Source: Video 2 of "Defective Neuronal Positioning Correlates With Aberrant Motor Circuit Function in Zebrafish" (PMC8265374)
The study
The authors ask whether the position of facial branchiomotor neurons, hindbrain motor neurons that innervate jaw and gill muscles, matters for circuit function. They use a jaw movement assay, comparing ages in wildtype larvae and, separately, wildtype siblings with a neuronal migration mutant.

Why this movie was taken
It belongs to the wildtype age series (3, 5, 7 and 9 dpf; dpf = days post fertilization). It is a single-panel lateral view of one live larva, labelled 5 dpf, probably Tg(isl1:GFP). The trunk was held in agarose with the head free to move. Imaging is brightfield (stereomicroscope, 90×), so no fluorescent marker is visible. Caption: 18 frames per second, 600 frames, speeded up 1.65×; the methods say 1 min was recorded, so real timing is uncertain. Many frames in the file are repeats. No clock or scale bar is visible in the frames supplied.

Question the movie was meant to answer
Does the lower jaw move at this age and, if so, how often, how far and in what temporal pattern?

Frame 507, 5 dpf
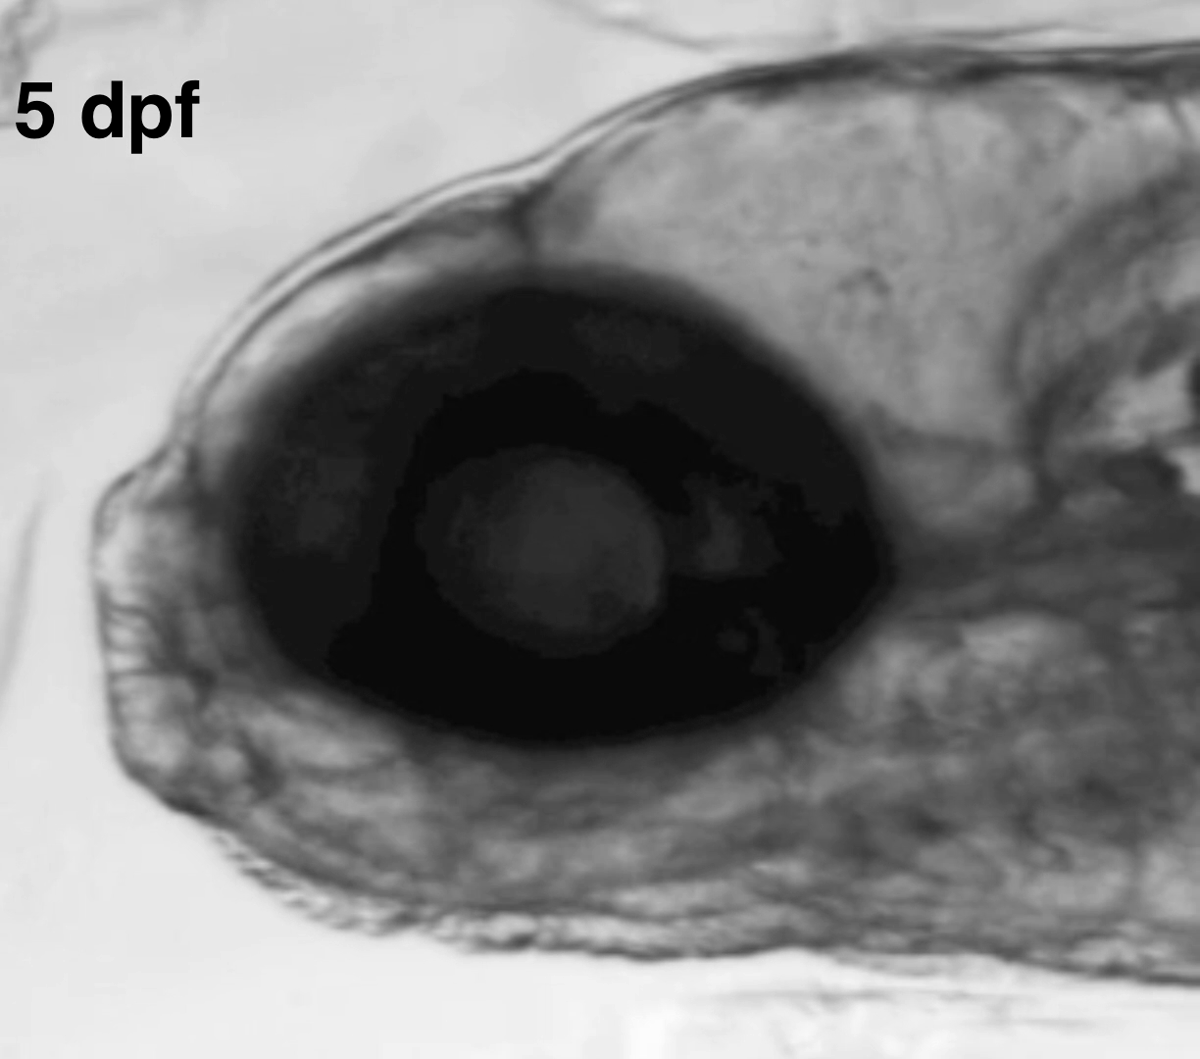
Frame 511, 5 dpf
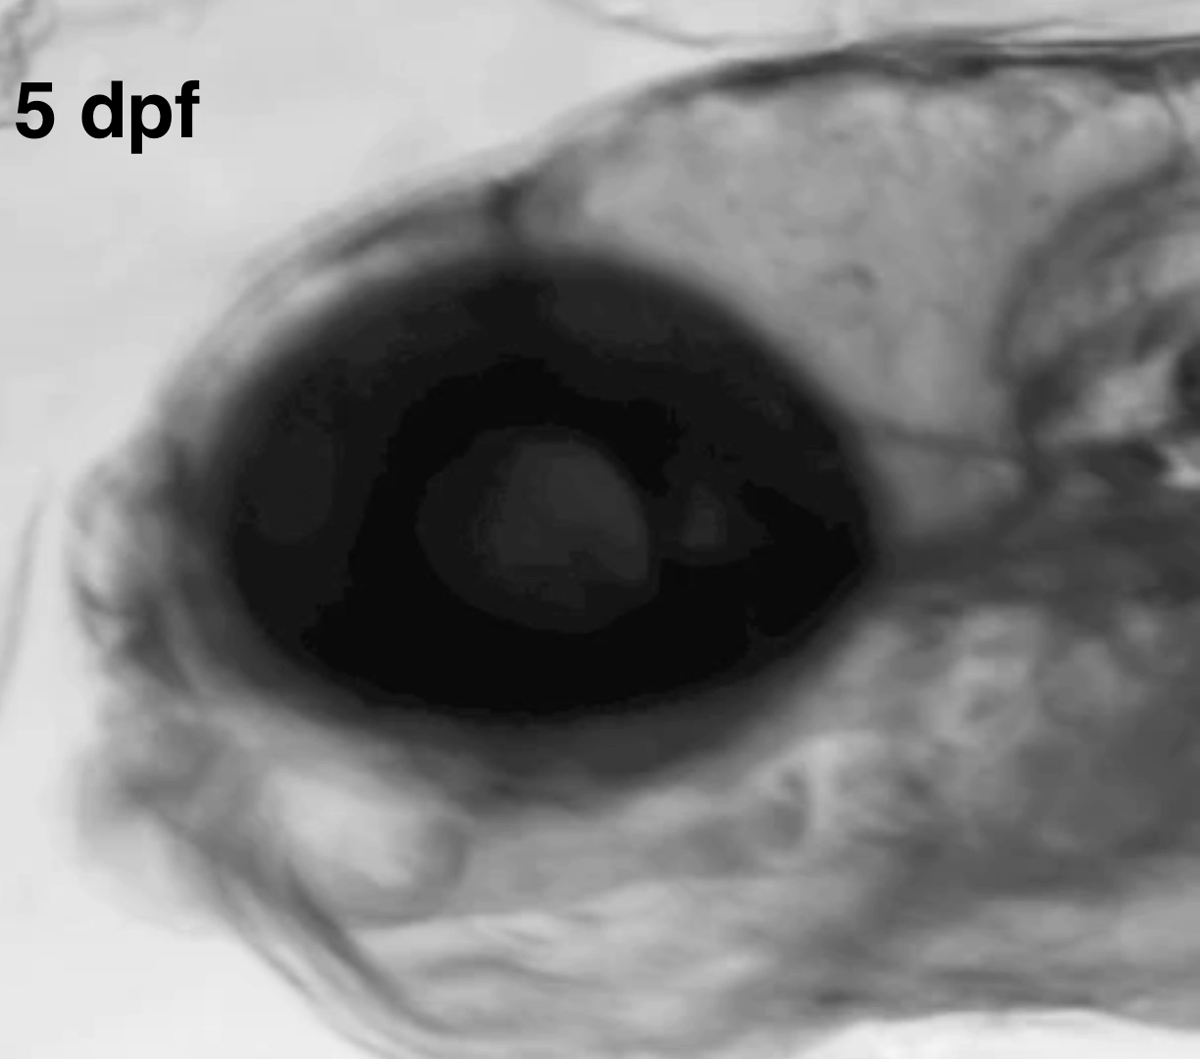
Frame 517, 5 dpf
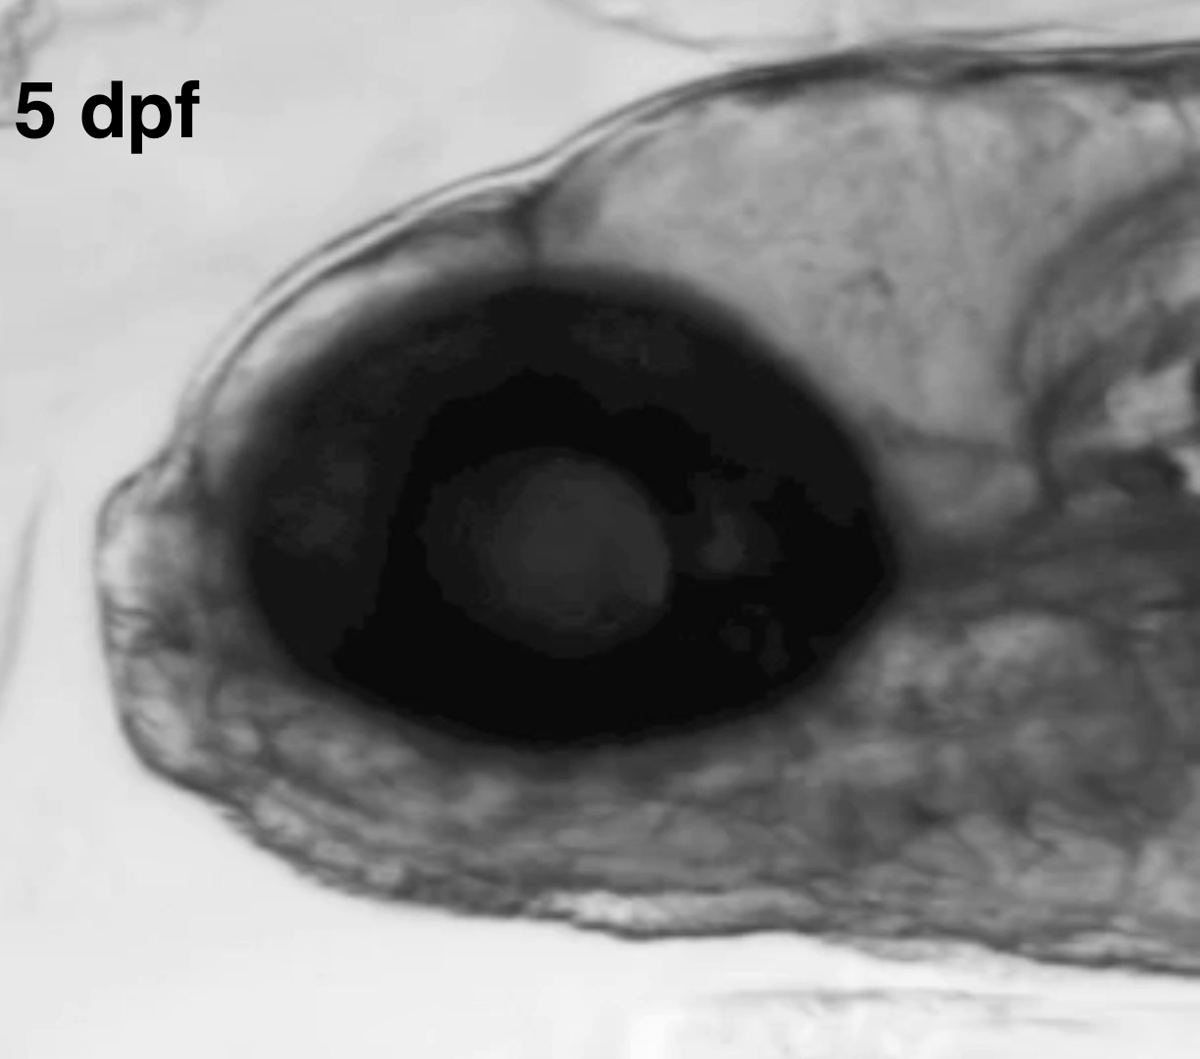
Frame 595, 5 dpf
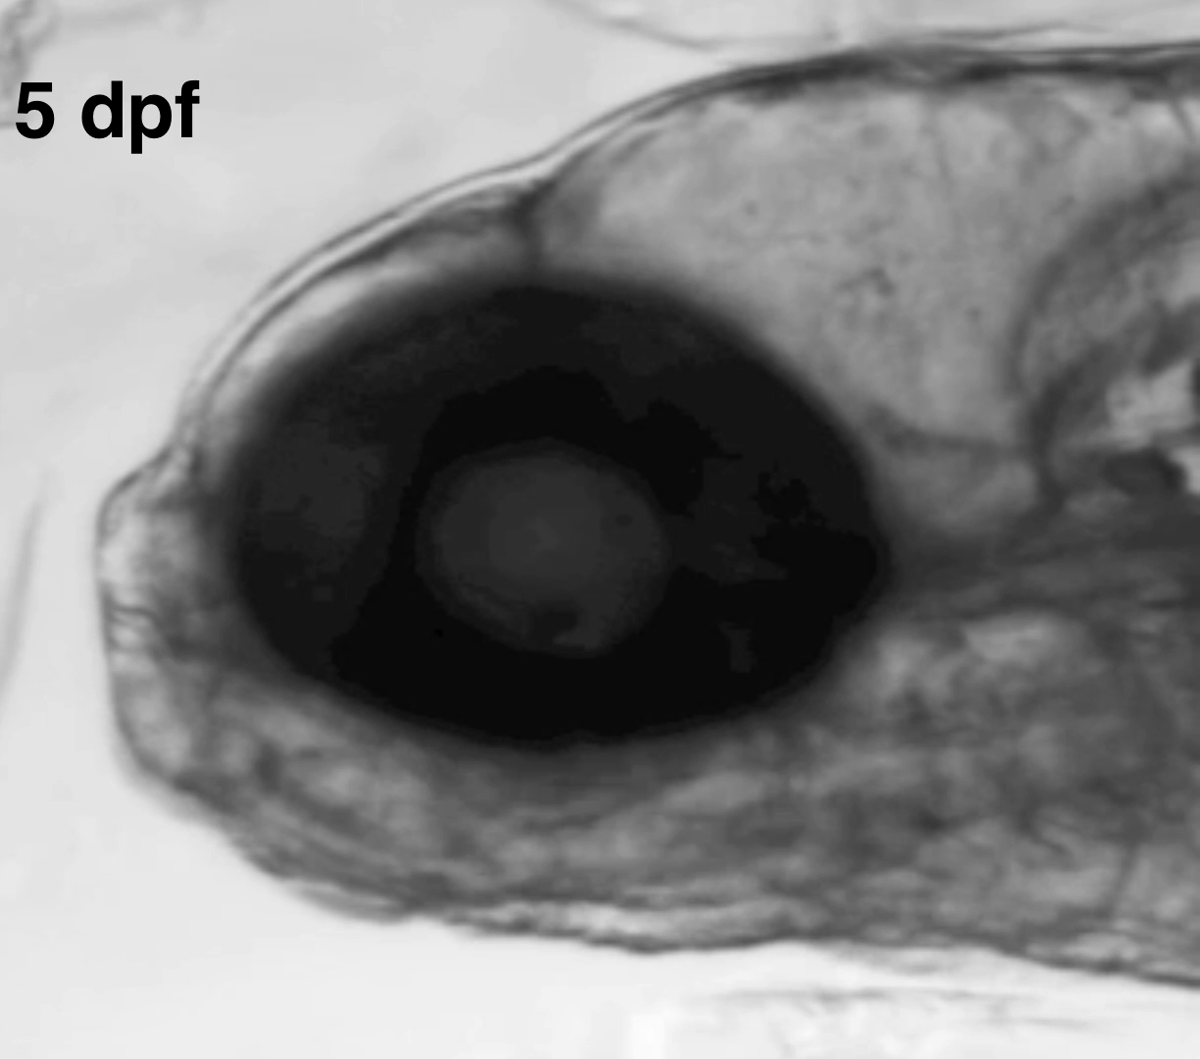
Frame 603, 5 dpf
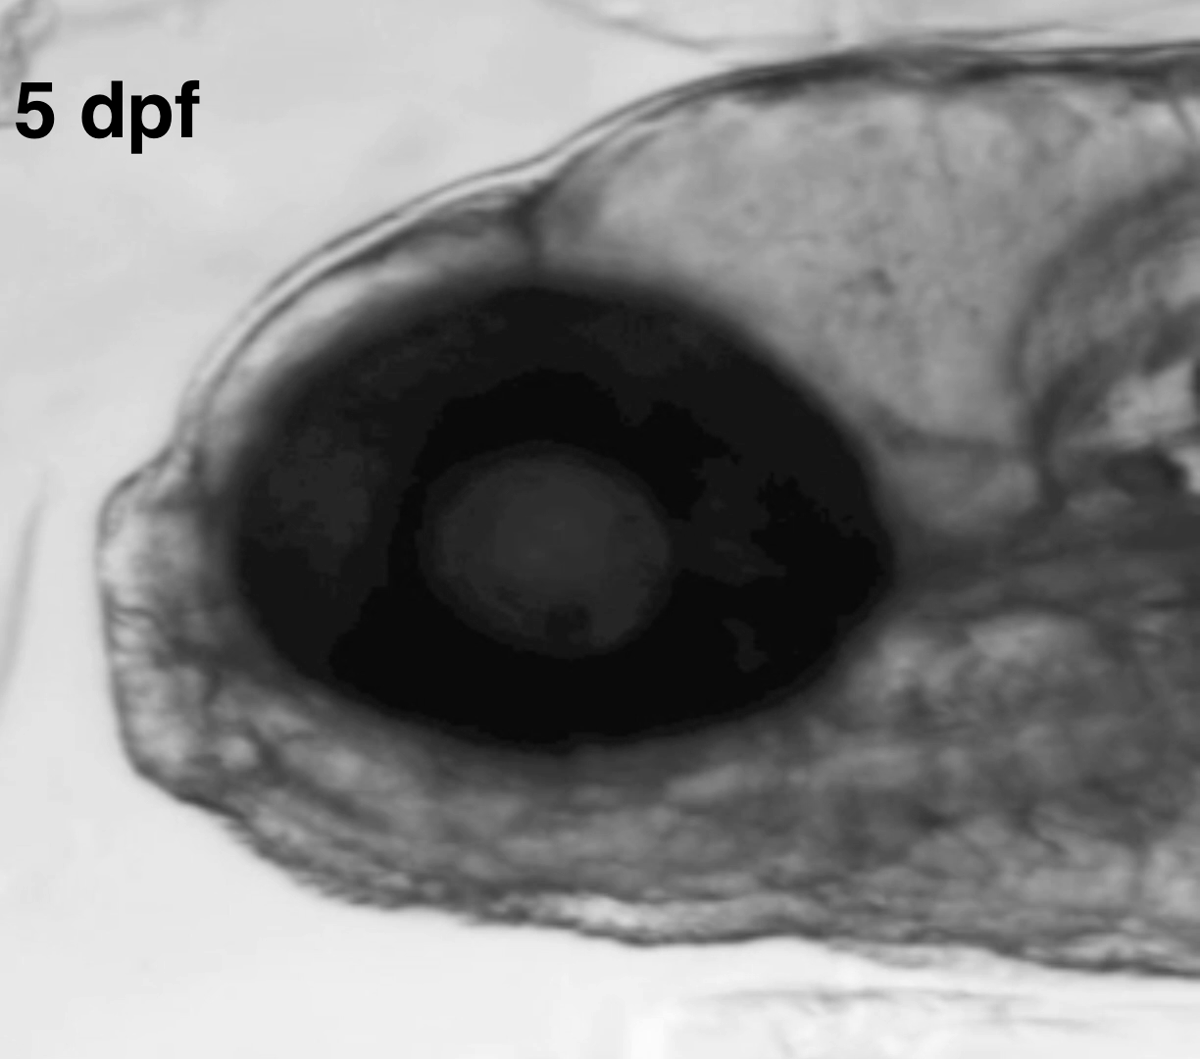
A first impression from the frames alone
One gape is followed by a lasting change of jaw and hyoid posture, not a return to the earlier resting shape. Seen: before the gape the larva returned again and again to one folded posture (for example views 155, 259, 345, 448 and 499). After the single wide gape the chin sits farther back, the floor lies nearer the eye and the row of fine folds is mostly gone. This altered posture is still there at 534, 551 and 568, loosens slightly by 585, and is only partly undone at 595 to 603. Earlier small drops, such as the one at 125, were followed by the folded posture in the very next view, so the reset is specific to the big stroke. Inference: the gape may trigger a long after-contraction of the hyoid elevators and jaw closer, or the jaw and hyoid linkage may settle mechanically into a second stable position until small strokes work it loose. It happened once only.

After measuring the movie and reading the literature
Mouth floor stays raised after one gape
After the one very wide mouth opening seen in this young zebrafish, which came with a jerk of the whole head, the mouth floor stayed raised and the head slightly drawn back for about five seconds; it happened once, and whether muscles or a shift of the head in its gel held it there was not tested.

No test here can show why the posture changed: that needs muscle recording, a paralysed control and more wide gapes at full frame rate, and the files offer none. What follows separates what is seen from what is guessed.

Seen. In this 5 dpf larva the mouth floor stayed near one level for 85 distinct images (SD 6.1 px). One image then shows a very wide gape with a forward, upward jerk of the whole head. In 14 of the next 15 images the floor is higher than in any of the 85 before. It is not back at baseline when the file ends, about 5 s later if an image is 0.33 s (inferred). This is 1 event in 1 larva.

Two corrections. The head itself settled 4-9 px farther back at the nose, with the nose slightly down, so most of the chin's backward movement is head movement. The rise is not only head movement: the mandible is 10-27 px higher relative to the nose in 14 of 15 images. Smaller raised postures, up to 17.8 px, also occurred before the gape.

Other movies. None of the 4 jaw movies opened repeats the full event. In the 7 dpf olt mutant the floor lifts 9 times with a decay near 0.8 s; 3 of the 4 openings I looked at were followed by a lift. In the 7 dpf wildtype sibling 1 floor rise accompanies a head displacement for 2-3 s. Around 41 gapes in the finely sampled 7 dpf movie no lasting shift is visible, and the 3 dpf larva shows nothing comparable.

Against a general after-gape lift: in this same larva 0 of 5 smaller floor drops were followed by a raised floor. Floor height also covaries with head shift (r = -0.85), which passive resettling in the agarose would give. For active holding: the floor swings by 20 px while the head moves 2 px, and it partly releases and rises again. I put prolonged or repeated jaw and hyoid elevation at 45% and passive resettling at 35%.

The source paper scores opening movements only; Figs 1 and 3 and Supplementary Figs 1, 2 and 4 do not plot posture after a gape. The nearest anatomy paper I opened names muscles that raise and lower the hyoid but gives no time course. My searches found no report of such a held posture, but they were limited. It is a modest single-event observation.

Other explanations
1. Passive resettling of the head in the agarose, 35%. For: head shift begins at the same image and persists; it covaries with floor height; pre-gape raised floors came with little head shift (pre-gape fit predicts 1.0 px, measured mean 5.6 px); Movie 4 pairs floor rise with head displacement. Against: the mandible rises relative to the nose; floor height swings by 20 px while head shift changes by 2 px; in Movie 4 the floor largely returns while the head stays displaced. Not excluded; tug of the head by jaw muscles would give the same covariation.
2. Change of tonic posture that merely coincides with the gape, 12%. For: slow rise to -17.8 px at 263-281 without a sampled wide gape. Against: the largest shift starts in the image right after the largest stroke. At ~3 images per s unseen strokes cannot be ruled out.
3. Bistable mechanical latch, 6%. For: step-like onset. Against: graded positions and repeated return after partial release. A paralysis test is needed and cannot be run.
4. Imaging artefact (roll, focus, splice), 2%. Brain and ear patches match at 0.93-1.0 after the gape and eye height is nearly unchanged.

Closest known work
PMC8265374 (source, opened): same assay and movies; counts and sizes openings, not posture afterwards.
PMC2270811 (opened, passages): nearest on mechanism. Protractor hyoideus (from intermandibularis posterior + interhyoideus) mainly raises the hyoid bars but also lowers the mandible; sternohyoideus depresses the hyoid and opens the mouth. Anatomy only, no time course. Its mandible-lowering role fits poorly with the raised jaw, so a jaw closer would be needed too.
PMC3675323 (opened, passages): feeding strikes with trunk and jaw movement; no held posture in the passages read.
PMC9923008 (opened, passages): early larval breathing is irregular, buccal movements irregular until about 8 dpf; no post-gape posture in those passages.
Seen in search only, not opened: PMC7240303, PMC9882242. McArthur and Fetcho 2017 is cited by the source but was not found.
Left as new: one 5 dpf larva holding a raised mouth floor for about 5 s after one wide stroke.

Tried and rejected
Whole-patch phase correlation gave near-zero head motion; edge and patch tracking showed a 4-9 px shift, so it was discarded. The mandible match failed at 463 (hit the search limit). Movie 3: column 400 was saturated, columns 150 and 300 noisy; single gapes were not tested one by one, only averaged and plotted. Movie 4: front columns cut the chin outline, so only rear floor columns were used. 'An exaggerated version of an ordinary compression phase' was weakened: 0 of 5 smaller drops in this larva lead to a raised floor. 'Specific to the big stroke' is in line with that 0 of 5 but rests on one big stroke. Fold loss was judged by eye, not measured.

